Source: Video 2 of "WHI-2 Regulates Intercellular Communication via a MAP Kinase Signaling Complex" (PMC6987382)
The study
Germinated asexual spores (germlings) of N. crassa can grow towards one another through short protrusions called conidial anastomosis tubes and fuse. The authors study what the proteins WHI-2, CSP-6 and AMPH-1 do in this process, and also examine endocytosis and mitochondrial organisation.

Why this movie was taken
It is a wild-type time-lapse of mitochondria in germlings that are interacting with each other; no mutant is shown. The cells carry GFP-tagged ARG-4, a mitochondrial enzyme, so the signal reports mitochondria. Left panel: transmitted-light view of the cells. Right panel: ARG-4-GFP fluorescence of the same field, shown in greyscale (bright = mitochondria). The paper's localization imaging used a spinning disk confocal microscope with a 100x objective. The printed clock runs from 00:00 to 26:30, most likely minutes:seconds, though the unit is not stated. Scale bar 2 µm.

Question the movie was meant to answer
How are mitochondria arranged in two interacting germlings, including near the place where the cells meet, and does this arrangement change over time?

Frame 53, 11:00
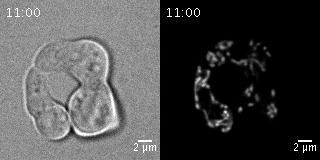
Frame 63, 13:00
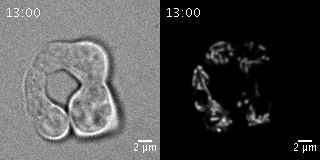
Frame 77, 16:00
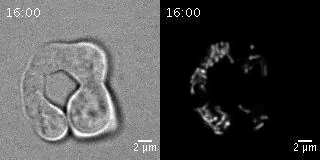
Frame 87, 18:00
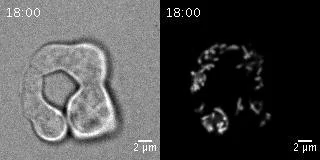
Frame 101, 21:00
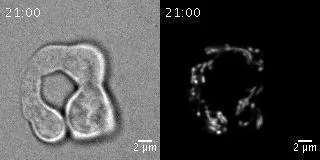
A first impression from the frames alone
Mitochondria briefly enter the exclusion strip, then leave it before the wall line disappears. Seen: from about 15:30 to 16:30 the larger cell's cluster sends grains across most of the roughly 1 µm strip, close to the partner's cluster. By 17:00 the strip is clear again, and lasting occupation starts only around 20:00. A faint wall line is still traceable during the first entry. Inference: leaving the exclusion zone and opening the wall may be separate steps, with the apical barrier (cortical actin or secretory vesicles) relaxing for about a minute before fusion. A small early pore that did not widen, or grains passing above or below the contact plane, would look similar. The legend says ARG-4 is absent from the zone until fusion, so an earlier entry and retreat would refine that description.

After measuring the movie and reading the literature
Mitochondria-free gap at fusing cells closes unevenly
In one filmed pair of fungal cells about to merge, the mitochondria-free gap between them narrows unevenly and looks clear again in single frames before mitochondria settle across it, but the film cannot tell a real retreat from ordinary jostling in and out of view.

Two wild-type Neurospora germlings meet tip to tip, and each tip holds a cluster of mitochondria with an empty strip between. The first reader saw the larger cell's mitochondria enter the strip at 15:30-16:30, leave by 17:00, and occupy it for good only from about 20:00. This is one pair in one movie, with no membrane, actin or mixing marker, so neither a relaxing barrier nor an early pore can be tested here.

The movie holds 54 distinct time points, 30 s apart. After drift correction the strip is almost empty from 4 to 14.5 min. Its occupancy is 18% at 16.0 min, zero at 17.0, 33% at 18.0, 1% at 19.5, and mostly 20-50% from 20 to 25 min. The distance between the clusters agrees: 0 at 16.0, 0.67 µm at 17.0, 0 at 18.0, 0.80 at 19.5 and 0 at 20-21 (threshold 40). The dip at 17.0 between 16.0 and 18.0 survives thresholds of 25-70 and simulated drift errors, and focus does not step between 16.5 and 17.0. So an approach and a clear frame are there.

The description is too simple, however. The first clear state is one frame; the strip at 18.0 is about as full as later; a second clear frame follows at 19.5. The first approach fills at most 18% of the strip and closes the gap only at the lowest distance threshold. Whether any grain crossed the wall is not known: the offset between panels cannot be measured well enough. The wall line is no clock either, because focus steps at 17.5-18.0 and a dark line remains at 20-21 min while mitochondria cross its place.

Ordinary movement near a shrinking gap explains most of this. The gap also narrowed and reopened at 9.5-10 min, and reopened after crossing at 21.5-22 min; fluctuations are as large after 20 min as before. Two measurements speak against it: the strip itself stayed almost empty for ten minutes before 15 min, and control strips inside the clusters did not empty at 17.0 min. Something therefore changed at about 15 min, but its cause is untested.

The source paper reports tip exclusion until fusion, in text, Fig. 3D and the movie legend, without closing kinetics. Related papers show mitochondria moving through fused tubes in Fusarium (PMC5937734) and polarity proteins ringing the opening pore in Neurospora (PMC3265482). What is left as new is small: an uneven loss of exclusion in this one pair.

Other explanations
1. Apical barrier (actin or vesicles) relaxes and is restored before fusion. For: strip empty for 10 min, entered, empty again at 17.0; not explained by GFP sharpness, threshold or drift. Against: recovery is one frame and approaches resume at 17.5; similar narrowing at 9.5 min. No barrier marker, so untested. About 0.10. 2. Small early pore at about 16 min with intermittent mitochondrial passage. For: gap closes at 16.0 at the low threshold; a DIC line is still seen at 20-21 min while mitochondria cross, so the line does not exclude a pore. Against: the closure at 16.0 is lost at thresholds 60 and 80. No mixing marker, so untested. About 0.15. 3. Focus or drift artefact alone. For: DIC focus steps at 17.5-18.0, which could affect the second entry. Against: no DIC contrast or GFP sharpness step between 16.5 and 17.0 (46/44; 0.373/0.366); dip robust to drift jitter. About 0.05.

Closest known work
Nearest: PMC6987382 (source; opened): same exclusion from CAT tips until fusion; what is left is only the uneven time course of its loss in the authors' own movie, n = 1 pair. PMC5937734 (opened): Fusarium oxysporum; mitochondria move through fused CATs; no exclusion strip described in the passages read. PMC3265482 (opened): N. crassa BUD-6, SPA-2 and BNI-1 collect at the contact, ring the opening pore and disappear shortly after cytoplasmic continuity; the tip machinery a barrier model could invoke; no mitochondria in the passages read. PMC12561907 (opened): CSR-3 expanding ring at the N. crassa fusion pore; supports gradual widening. PMC13075794 (opened): EOP-1 and SO oscillate at interacting tips; no organelle exclusion found. Nothing found with a pre-fusion entry and retreat (searches).

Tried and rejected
Polar kymograph about the hole: clusters at different radii overlap in angle; replaced by a wall-normal profile. First hole segmentation failed; a hand polygon was used. Panel offset: first taken as about 0.7 µm to argue that grains stay on the larger cell's side; repeat by time window gave SD 3-5 px, so that argument was dropped. DIC wall line as a pore clock: rejected (focus step, and line still visible at 20-21 min). Repeated frames, drift, threshold and focus at 16.5-17.0 were checked and do not make the dip. Searches on reversible pores and mitochondria-free apices gave nothing closer.

